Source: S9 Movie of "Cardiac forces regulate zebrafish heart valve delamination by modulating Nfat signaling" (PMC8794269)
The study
The authors image the superior atrioventricular (AV) valve in living zebrafish embryos, in beating and stopped hearts, and test how mechanical forces from heartbeat and blood flow affect its formation. One way they alter these forces is the gata1 mutant, in which red blood cell formation is inhibited.

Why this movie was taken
It is a later time point of one gata1 -/- embryo, already filmed at 80 hours postfertilization (hpf), returned to the incubator and filmed again at 98 hpf. Green is Kaede in endothelial cells, including the endocardium lining the heart (Tg(fli1a:gal4ff;UAS:Kaede)). Magenta is BODIPY TR Ceramide, a dye that counterstains blood plasma and cardiac jelly. Single panel, spinning disk microscope, 100 frames per second; 80 frames, printed clock 0 to 790 ms. Scale bar 20 µm. The paper orients images with the ventricle on or toward the left and the atrium on or toward the right; no structures are labelled in the frames.

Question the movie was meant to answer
In this mutant at 98 hpf, what form does the superior AV valve have, and how does it sit and move relative to the adjacent canal wall during the heartbeat?

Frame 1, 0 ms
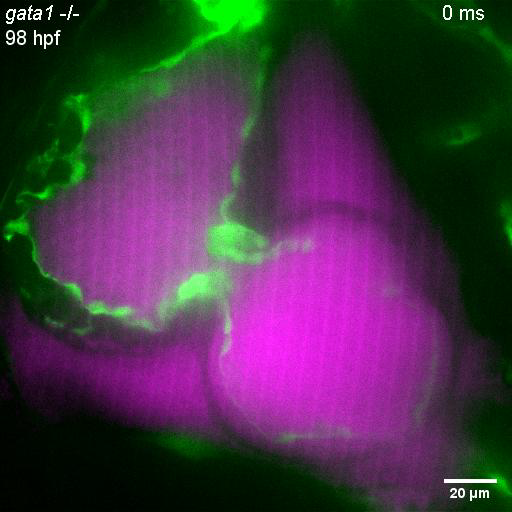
The embryonic heart pumps blood from the atrium, the rounded, plasma-filled chamber on the right, into the ventricle, whose Kaede-positive endocardium is folded around trabeculae on its outer wall. Between them, the endocardium thickens into two facing masses at the AV canal. The upper one is probably the superior valve, though nothing is labelled. Normally, atrial contraction pushes blood between the two sides, and they meet as the ventricle contracts, limiting backflow. From other work, the superior valve grows from an endocardial cushion into a thin leaflet that separates from the canal wall. The gata1 mutant lacks red cells, so its blood should be less viscous and exert less shear on the endocardium; the movie probes what valve forms under that altered force.

Here the upper mass is still compact, roughly 20 µm long, with brighter Kaede-positive edges around a dimmer interior, suggesting several cells rather than a thin flap. It sits against the dark canal wall, continuous with thin endocardium toward both chambers, and no plasma-filled gap is evident behind it. A narrow passage separates it from the opposite mass. The atrium is distended, and the ventricle also holds plasma, so atrial contraction may be about to begin; one frame cannot establish the phase or whether the valve moves independently of the wall.

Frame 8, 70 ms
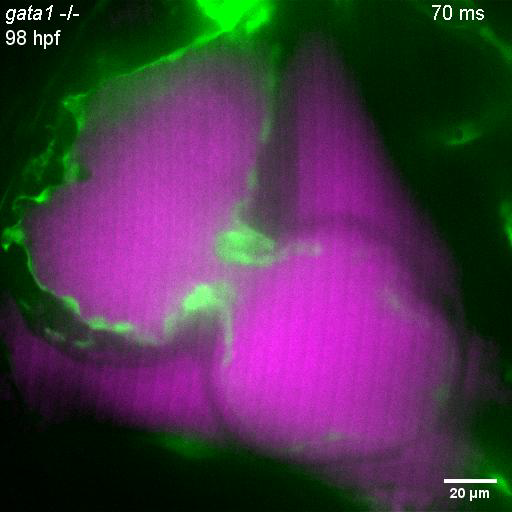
The heart rests for about 50 ms and then begins to fill the ventricle, probably as atrial contraction starts. Until then the chambers and both valve masses barely move. In the last 10–20 ms, the ventricular endocardium above the superior mass is pushed about 7 µm toward the atrium, widening the ventricle, while the atrial roof lowers and the atrial outline begins to change. This supports the earlier guess of a late-diastolic start, although tissue moving through the focal plane could exaggerate it.

The passage between the two masses widens from about 4 to 6 µm, mainly because the opposite mass pulls away. The superior mass shifts about 3–4 µm toward the atrium and flattens slightly, in the same direction as its neighbouring endocardium and the canal wall. It remains compact, with no plasma-filled gap visible behind it and no flap swinging free. So far it is probably carried by the wall, but the strongest test comes when flow peaks or reverses.

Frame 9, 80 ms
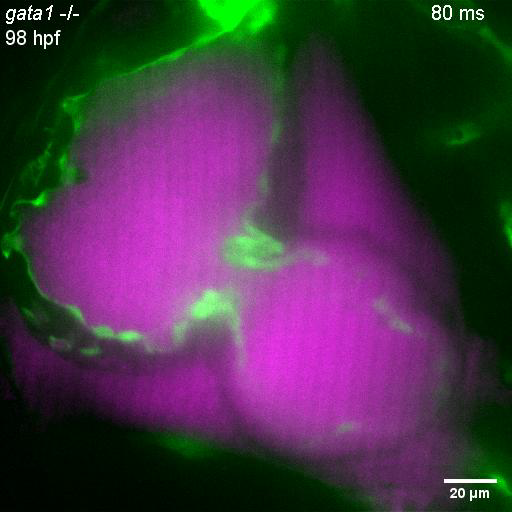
The atrium is now clearly contracting, which strengthens the reading of late-diastolic filling. Its boundary draws inward on several sides: the roof endocardium next to the superior mass drops about 4 µm, and the Kaede-positive patches along the far wall and floor move toward the lumen. Blood displaced into the ventricle probably pushes out the ventricular endocardium above the valve, which advances another 4–5 µm toward the atrium.

The superior mass travels about 3–4 µm the same way, with the dark canal wall and the opposite mass moving by similar amounts, so the whole AV junction is shifting and the passage stays open. The mass also rounds up, and its wall-side Kaede-positive layer begins to peel from the rest: a shallow notch, open to the ventricle, appears beneath an oblique band that stays on the dark wall. This is where a leaflet would be expected to split off. In other work the cushion's two cell layers part from each other, releasing a two-cell-thick leaflet (PMC13025464), and in the companion 80 hpf control a Kaede-positive layer stays on the wall while plasma fills the space between it and the leaflet. Here the notch is small and no flap swings free; tissue shifting through the optical section could contribute to its appearance.

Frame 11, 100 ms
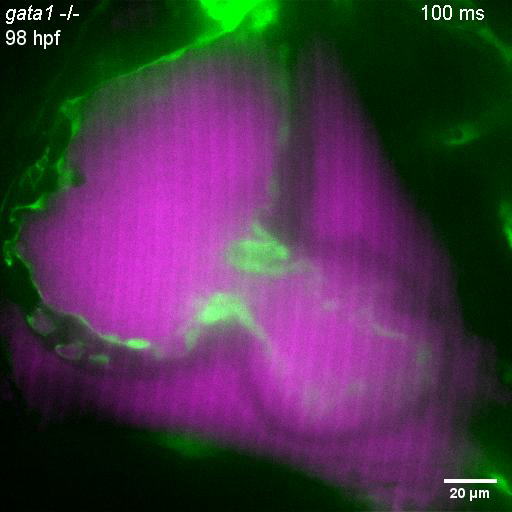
Atrial contraction is now at its fastest so far, driving plasma into the ventricle. The atrial floor endocardium rises about 14 µm, the wall below the opposite mass sweeps inward by a similar distance, and the far wall moves in by about 7 µm. Hazy Kaede signal spreads over the dimming plasma, probably because contracting wall enters the optical section.

The ventricle yields: its endocardium above the valve moves another 3 µm toward the atrium, and its floor moves outward 3–4 µm. Plasma-containing recesses ringed by Kaede-positive endocardium become clearer along the floor, perhaps intertrabecular spaces stretched open by filling, or new tissue entering the plane.

The superior mass moves only about 3 µm, with the canal wall, and the opposite mass about 4 µm; the passage stays open. The notch beneath the oblique band deepens to roughly 3–4 µm. The Kaede signal drops inside it and the dye brightens toward its ventricular mouth, well above the level in the cells though below that of open lumen. So plasma probably enters a narrow cleft between the wall-lining layer and the luminal mass, while the mass itself remains a thick oval attached at its atrial end.

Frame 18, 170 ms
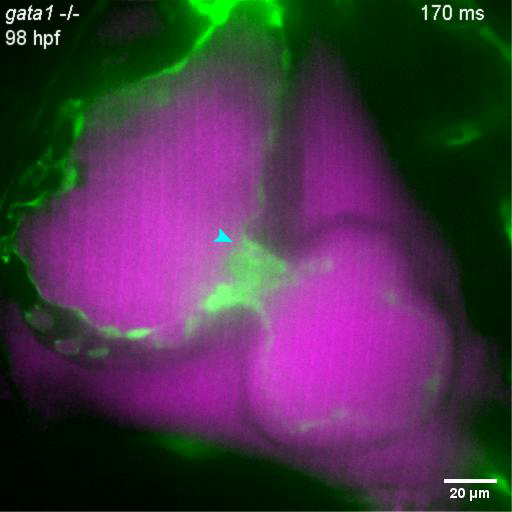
The heart passes from atrial to early ventricular contraction, and the AV canal closes. The two endocardial masses converge mostly within the first 20–40 ms: the superior one moves about 5 µm toward its partner, which rises about 5 µm, and the plasma-filled passage disappears. They then stay pressed together while the ventricular roof and floor move inward by roughly 4–5 µm and the atrium rounds out and refills. Refilling behind a closed canal suggests venous inflow, but uniformly stained plasma cannot exclude a slight leak.

The superior mass changes from an oval to a broad wedge, probably because its cells are squeezed between canal wall and partner. The notch beneath its wall-side band is widest near 120–130 ms, as the masses meet, when the wall-lining layer and the luminal mass stand about 7–8 µm apart between their centres. It is nearly pressed shut by 150 ms, then returns by 170 ms as a thin line of weaker Kaede signal under the band, at the corner marked by the arrowhead. The layers therefore hinge apart and together with the beat at their ventricular edge. The bulk of the valve still closes by thick apposition and stays attached, rather than acting as a free leaflet.

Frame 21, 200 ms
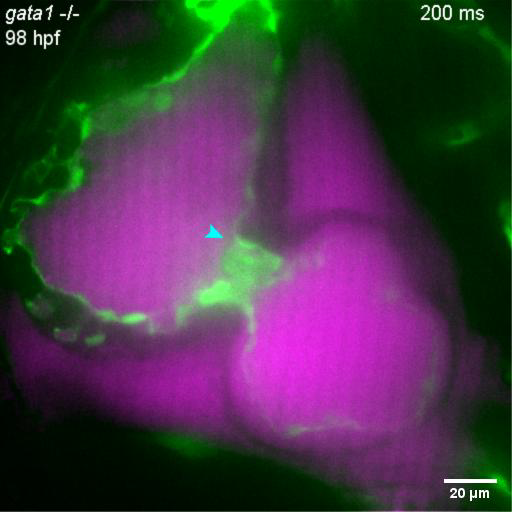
The ventricle is squeezing harder, and the AV canal is being drawn into it while staying closed. The ventricular floor rises about 5–6 µm, the endocardium above the valve moves about 4 µm into the chamber, and the trabeculated outer wall bunches inward slightly. Kaede haze spreads over the dimming ventricular plasma, probably as contracting wall enters the optical section. The atrium's ventricular edge advances about 5 µm, so the chamber enlarges, probably because descent of the AV junction pulls it open in addition to venous inflow.

The superior mass and its partner travel together, about 2–3 µm toward the ventricle, and no plasma-filled channel opens between them. The dark canal wall follows in the same direction. Beginning at the arrowhead, the wall-side Kaede-positive band sharpens and the thin line beneath it becomes a clearer slit between two cell layers, with their centres about 5–6 µm apart. Dye in the slit is slightly brighter than in the cells on either side but well below the lumen, so it may hold a thin film of plasma or stained jelly. The mass does not bow toward the atrium: rising ventricular pressure coincides with a narrow parting at the valve's ventricular corner, without lifting a free leaflet.

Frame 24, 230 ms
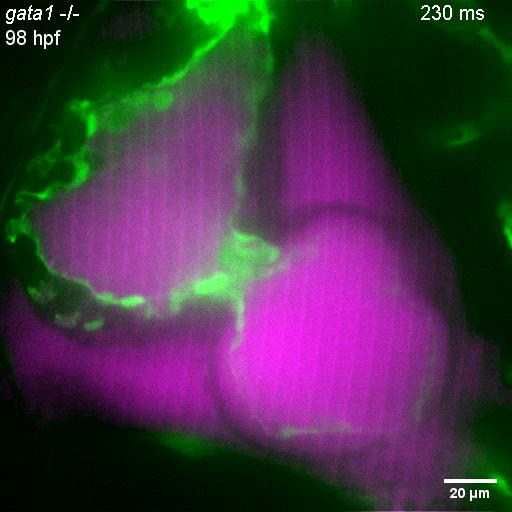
Ventricular contraction continues at a steady pace, and the AV canal still holds its seal. The floor endocardium rises about 2 µm every 10 ms, roughly 6–7 µm in all, and the trabeculated outer wall draws in 3–4 µm. The dark cores ringed by Kaede-positive endocardium look rounder there, probably because the trabecular muscle they enclose is shortening and thickening. The ventricle is therefore probably ejecting, although the outflow itself cannot be followed here. The atrium grows again, its edge beside the ventricle advancing about 5 µm, as expected from venous inflow plus traction from the moving AV junction.

The superior mass moves about 3 µm and its partner 3–4 µm, in the same direction as the canal wall, with no plasma-filled channel opening between them. The superior mass keeps its wedge shape, but the slit between its wall-side band and the next Kaede-positive layer reaches its clearest state, running about 8 µm into the mass from the ventricular corner. Its dye signal is a little above that of the bordering cells and the muscular wall, and far below the lumen. Kaede signal partly bridges its mouth. It therefore looks like a shallow separation between cell layers, much narrower than the open plasma space behind the 80 hpf control leaflet; what fills it is unresolved.

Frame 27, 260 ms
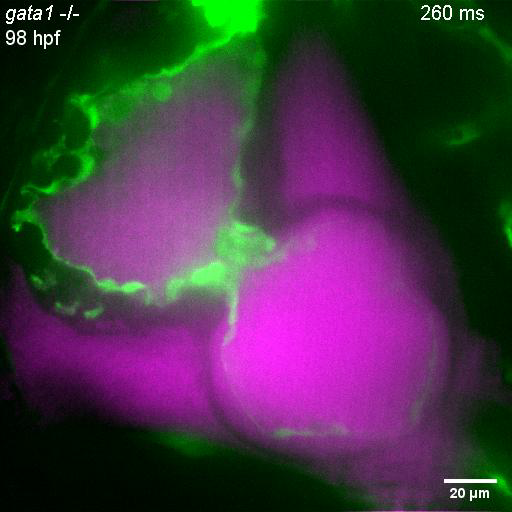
The ventricle keeps ejecting at much the same rate, and its wall is now visibly squeezing its own recesses. The floor endocardium rises another 5 µm or so, again near 2 µm every 10 ms, and the trabeculated outer wall draws in about 4 µm. A plasma-containing recess in the floor, beside the opposite valve mass, narrows steadily from about 8 to 6 µm. This fits an intertrabecular space closing as the surrounding muscle shortens, and supports the earlier idea that filling had stretched such spaces open.

The AV junction moves with the ventricle: the superior mass and its partner each travel about 4 µm, the canal wall follows, and the atrial roof and ventricular side advance 3–4 µm, further enlarging the atrium. The masses remain pressed together with no visible plasma channel. The slit beneath the wall-side band persists within the superior mass, but it starts to fade and Kaede-positive tissue increasingly closes its ventricular mouth. Sustained systolic load thus carries valve and wall together in bulk; the layers stay parted only over a short, narrow stretch, and no leaflet is thrown free.

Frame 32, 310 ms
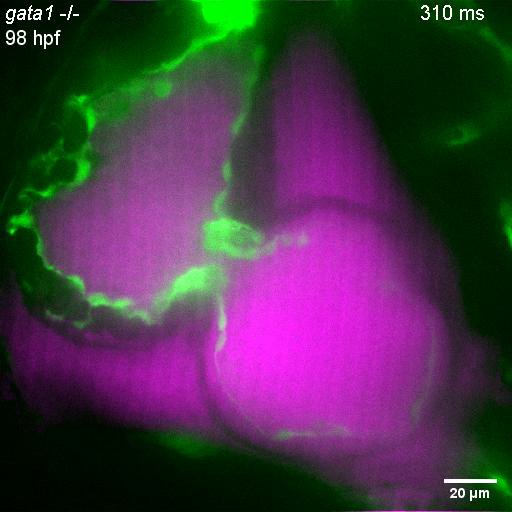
The ventricle switches from ejecting to relaxing, and the AV canal reopens. Its inward movement stalls at about 270 ms; the floor endocardium then moves outward roughly 6 µm, with the dark muscle behind it, while the trabeculated outer wall recoils about 2 µm. The two valve masses begin to part near 280 ms, and by 310 ms a plasma-filled passage about 4 µm wide separates them. Falling ventricular pressure probably allows early passive filling, although plasma cannot show flow direction and brief backflow remains possible. The atrium is not yet contracting: its ventricular edge still advances 3–4 µm.

The superior mass travels about 5–6 µm toward the ventricle, with the adjoining endocardium and dark canal wall, while its partner moves away with the relaxing floor. The mass lengthens from a wedge into an oval, probably because compression is released. The slit under its wall-side band closes between about 270 and 290 ms: the band settles onto the mass and the two form one strongly Kaede-positive ventricular end, while a separate dim core shows toward the atrium. So the layers part under load and come together as pressure falls, and the canal opens mainly as two bulky walls separate, without a leaflet swinging free in this plane.

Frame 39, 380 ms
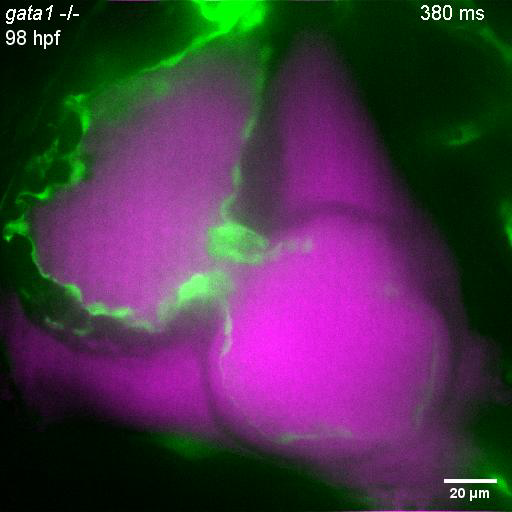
The ventricle is now filling slowly and passively, with the fast recoil of early relaxation behind it. Over 70 ms its endocardium eases outward in small, nearly even steps: about 3 µm above the superior mass and along the floor, and about 2 µm at the trabeculated outer wall. The atrium shows no strong squeeze. Its roof lowers and its ventricular side retreats by 2–3 µm, while its far wall hardly moves, so it is probably giving up some plasma through the open canal as the AV junction drifts back.

Both valve masses move 2–3 µm toward the atrium with their neighbouring endocardium and the dark canal wall, reversing the systolic pull. The passage stays about 4 µm wide. The superior mass remains a thick oval with a Kaede-positive rim and dimmer interior, joined to endocardium on both sides. No plasma-filled gap opens behind it, so gentle inflow does not separate a leaflet from the wall in this plane.

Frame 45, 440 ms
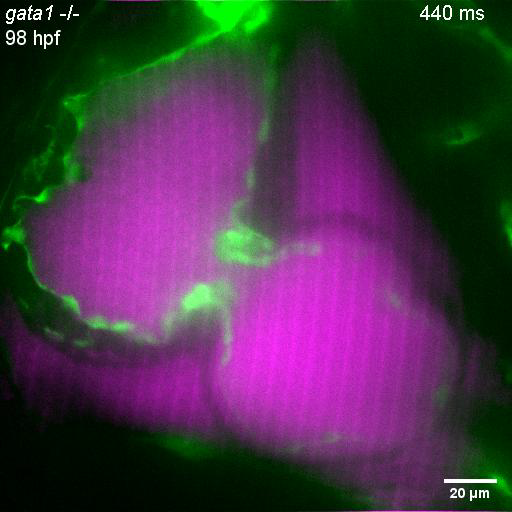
The heart rests at the end of diastole, then begins its next atrial beat. Until about 430 ms both valve masses and the ventricular wall stay almost still, so the slow passive filling seen earlier has levelled off. In the last 10 ms or so, the atrial roof drops about 4 µm and the Kaede-positive endocardium of the atrial far wall and floor breaks up into patches, probably because contracting wall shifts through the optical section. The ventricular endocardium above the superior mass moves 5–6 µm toward the atrium, as expected if atrial contraction is pushing blood into the ventricle. The same sequence began near 70 ms, giving a beat of roughly 370 ms, or about 160 per minute.

The superior mass and its partner both shift about 3 µm, with the dark canal wall, and the passage widens slightly. The superior mass stays a thick oval with a dimmer interior and no visible plasma gap behind it, so its wall-carried motion repeats from one beat to the next.

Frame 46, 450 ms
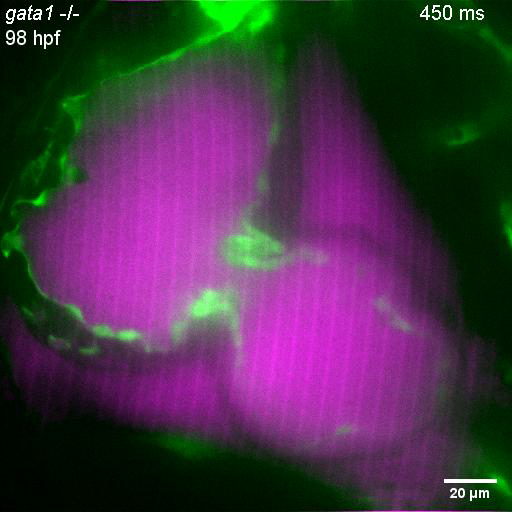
Atrial contraction is now driving the second filling of the ventricle, matching the first beat at 80 ms. The atrial roof drops another 4 µm, the floor endocardium rises about 3 µm, and a Kaede-positive strip stands out along the far wall as it shortens or enters the optical section. The ventricle yields: its floor moves outward about 3 µm, and its endocardium above the valve advances about 4 µm toward the atrium.

The superior mass travels about 4 µm and its partner about 4–5 µm, so the whole AV junction shifts while the passage stays open. The oblique Kaede-positive band stands out again along the wall side of the superior mass, and its ventricular tip begins to lift from the rounding mass beneath. Its return at the same phase favours real, hinged cell layers, though a repeating plane shift could contribute. The band itself stays on the dark canal wall, as a wall-lining layer would if the leaflet split off below it; the parting is only starting, and no free flap is present.

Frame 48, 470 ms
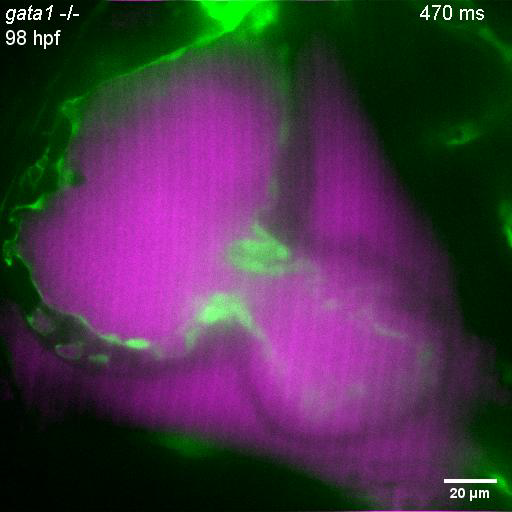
Atrial contraction reaches the same fast phase seen at 100 ms in the first beat, one cycle of about 370 ms earlier, so the pumping sequence repeats closely. The wall below the opposite mass sweeps inward about 15 µm, the atrial floor rises by a similar amount and the far wall moves in about 7 µm. The displaced plasma stretches the relaxed ventricle: its floor moves outward about 5 µm, its endocardium above the valve shifts about 4 µm toward the atrium, and rounded recesses ringed by Kaede-positive endocardium reappear in the floor.

The superior mass moves about 3 µm, with the canal wall, while its partner moves about 4–5 µm, and the passage stays open. The oblique wall-side band again ends in a sharp ventricular point, and the notch beneath it reopens to about 3–4 µm deep, as in the first beat. Dye brightens toward its mouth, above the level in the cells but below open lumen, so a little plasma probably enters. The repeat supports a real, shallow separation between the wall-lining layer and the luminal mass, while peak inflow still swings no free leaflet in this plane.

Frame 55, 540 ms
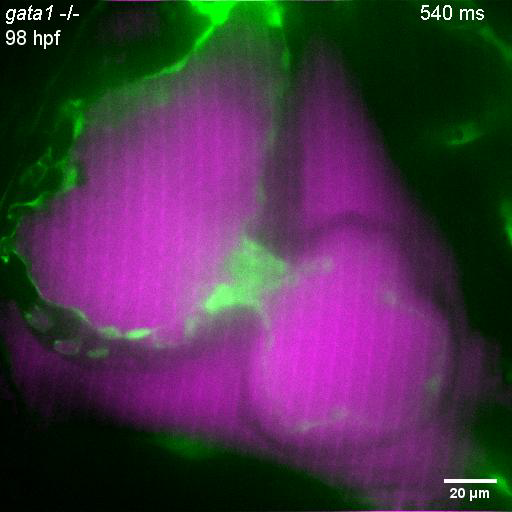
The second beat passes from atrial to early ventricular contraction, and the AV canal closes as it did between 100 and 170 ms. The superior mass moves about 5 µm toward its partner, which rises about 5 µm. The passage narrows to a slit by about 490 ms and disappears near 500 ms. The seal then holds while ventricular roof and floor move inward about 4 µm. Behind it, the atrium rounds out and brightens with plasma, consistent with relaxation and venous inflow, although a slight leak cannot be excluded.

The superior mass again changes from an oval into a broad wedge, with its wall-side point still joined to ventricular endocardium. The notch under its oblique band is widest near 490 ms, is pressed nearly shut by about 520 ms as the masses squeeze together, and returns by 540 ms as a thin dim line under the band. The same open–press–reopen sequence occurred in the first beat, so compression probably brings the two layers together briefly without sealing them, though a plane shift could exaggerate it. Closure again relies on bulky, wall-attached tissue.

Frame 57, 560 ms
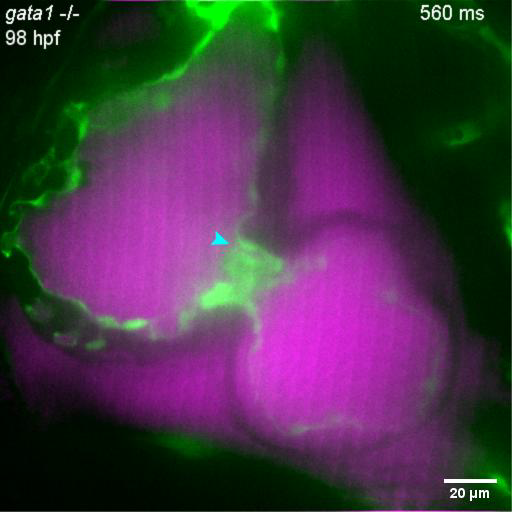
The ventricle is now ejecting in earnest, and the AV canal stays sealed as contraction pulls it inward, at the same phase as just before 200 ms in the first beat. The floor endocardium rises about 4 µm and the endocardium above the valve moves in about 3 µm. Ventricular plasma dims under Kaede haze, again probably as contracting wall enters the optical section. The atrium's ventricular side advances 3–5 µm, in keeping with traction from the AV junction plus venous inflow.

The superior mass and its partner shift together by only about 1–2 µm, with no plasma-filled channel between them. The wall-side Kaede-positive band sharpens over a dimmer line, and at the returning arrowhead this line reaches the wedge's ventricular corner, where the ventricular endocardium bends sharply to meet the band. As in the first systole, this is most simply a slit between the wall-lining layer and the luminal mass, with dye only slightly brighter than in the cells. The junction between band and ventricular endocardium stays continuous, as it does where a leaflet has separated in the companion control, but no free leaflet lifts here.

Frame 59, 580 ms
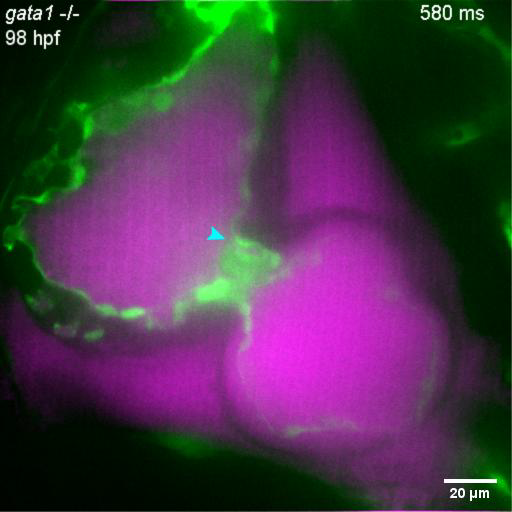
The ventricle keeps ejecting at the pace seen in the first beat, and the closed AV canal rides inward with it. The floor endocardium rises about 4 µm in two even steps, the endocardium above the valve moves in about 3 µm, and the trabeculated outer wall about 1 µm. The atrium's ventricular side advances about 4 µm and its plasma stays bright, consistent with refilling by venous inflow plus traction from the AV junction.

The superior mass and its partner each move about 2 µm together, and no plasma-filled channel parts them. Beneath the wall-side band, the dim line widens into an elongated slit bordered by two Kaede-positive layers, as it did by 230 ms in the first systole, and it lies directly inward of the arrowhead. Its dye signal again slightly exceeds that of the cells, so a thin plasma or jelly layer is possible. Because the slit continues the notch seen during atrial contraction, it is best read as a shallow separation of the valve from its wall-lining layer. It remains far too narrow to release a leaflet, and a repeating plane shift cannot be fully excluded.

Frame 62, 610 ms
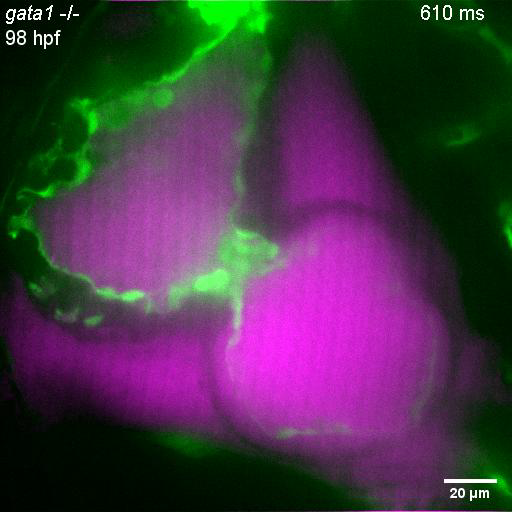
The ventricle continues to eject at an unchanged rate, reaching the phase seen near 240 ms in the first beat, and its traction now visibly stretches the atrial lining. The floor endocardium rises about 2 µm every 10 ms, 6–7 µm in all, and the trabeculated outer wall draws in about 3 µm. The floor recess beside the opposite mass narrows from roughly 9 to 7 µm, repeating the squeeze of an intertrabecular space by shortening muscle. The atrium's edges beside the ventricle advance about 5 µm, and the endocardial strand running from the opposite mass into the atrium becomes straighter and longer, probably pulled taut as the AV junction moves away.

The superior mass moves about 3–4 µm and its partner 3–4 µm, with the dark canal wall, and no plasma-filled channel parts them. The slit between the wall-side band and the rest of the wedge stays clear, though Kaede signal increasingly bridges its ventricular mouth, as in the first systole. Valve and wall are thus carried together in bulk, with only a narrow parting between their cell layers near the ventricular corner.

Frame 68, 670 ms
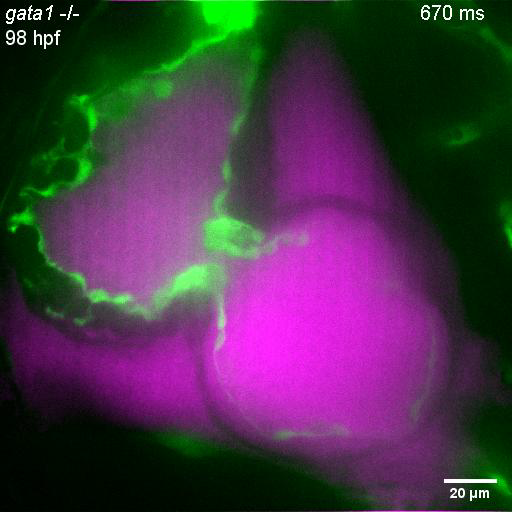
The ventricle finishes its second ejection and begins to relax, and the AV canal reopens. The floor endocardium rises another 3–4 µm, slowing until it stalls near 640 ms, then moves outward about 5 µm in accelerating steps. The two valve masses start to part around 650 ms and stand about 3 µm apart by 670 ms. Both the stall and the reopening come about 370 ms after those of the first beat. The atrium is not yet contracting; its ventricular side still advances about 5 µm, so reopening probably reflects falling ventricular pressure, although flow direction remains invisible.

The superior mass moves about 8 µm toward the ventricle, along with its endocardium and the canal wall. As compression eases, it changes from a wedge to a thick oval. The slit under the wall-side band closes by about 650 ms, band and mass joining in a dense Kaede-positive ventricular end, while a rimmed, dim core lies toward the atrium. The slit therefore opens and closes with the beat, whereas the core remains enclosed with no evident plasma. As in the first beat, opening separates two bulky walls without freeing a leaflet in this plane.

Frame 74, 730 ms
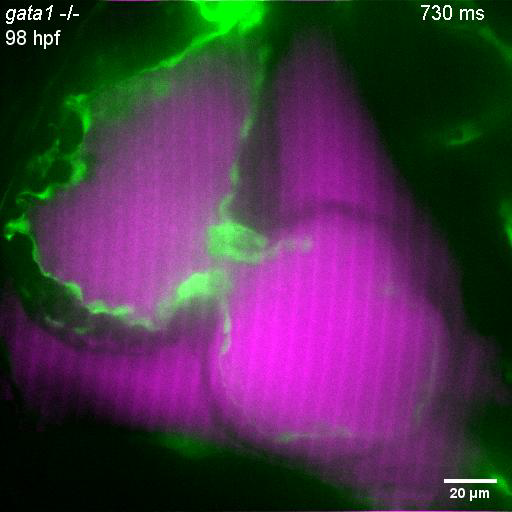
The ventricle has moved from fast recoil into slow passive filling, repeating the phase seen about 370 ms earlier. Its floor eases outward about 4 µm, the endocardium above the superior mass about 3 µm and the trabeculated outer wall about 2 µm, in small steps rather than the accelerating steps of early relaxation. The atrial roof lowers and the ventricular side retreats by 2–3 µm, while the far wall barely moves, so the atrium probably yields plasma without contracting. Fine stripes across the plasma are an imaging effect, not streamlines, so flow direction remains unseen.

Both valve masses drift 2–3 µm toward the atrium with their endocardium and the dark canal wall, and the passage stays open at about 4 µm. The superior mass remains a thick oval, its enclosed dim core now less distinct, perhaps through a slight plane shift. No plasma-filled gap opens behind it, so gentle inflow again moves valve and wall together in this plane.

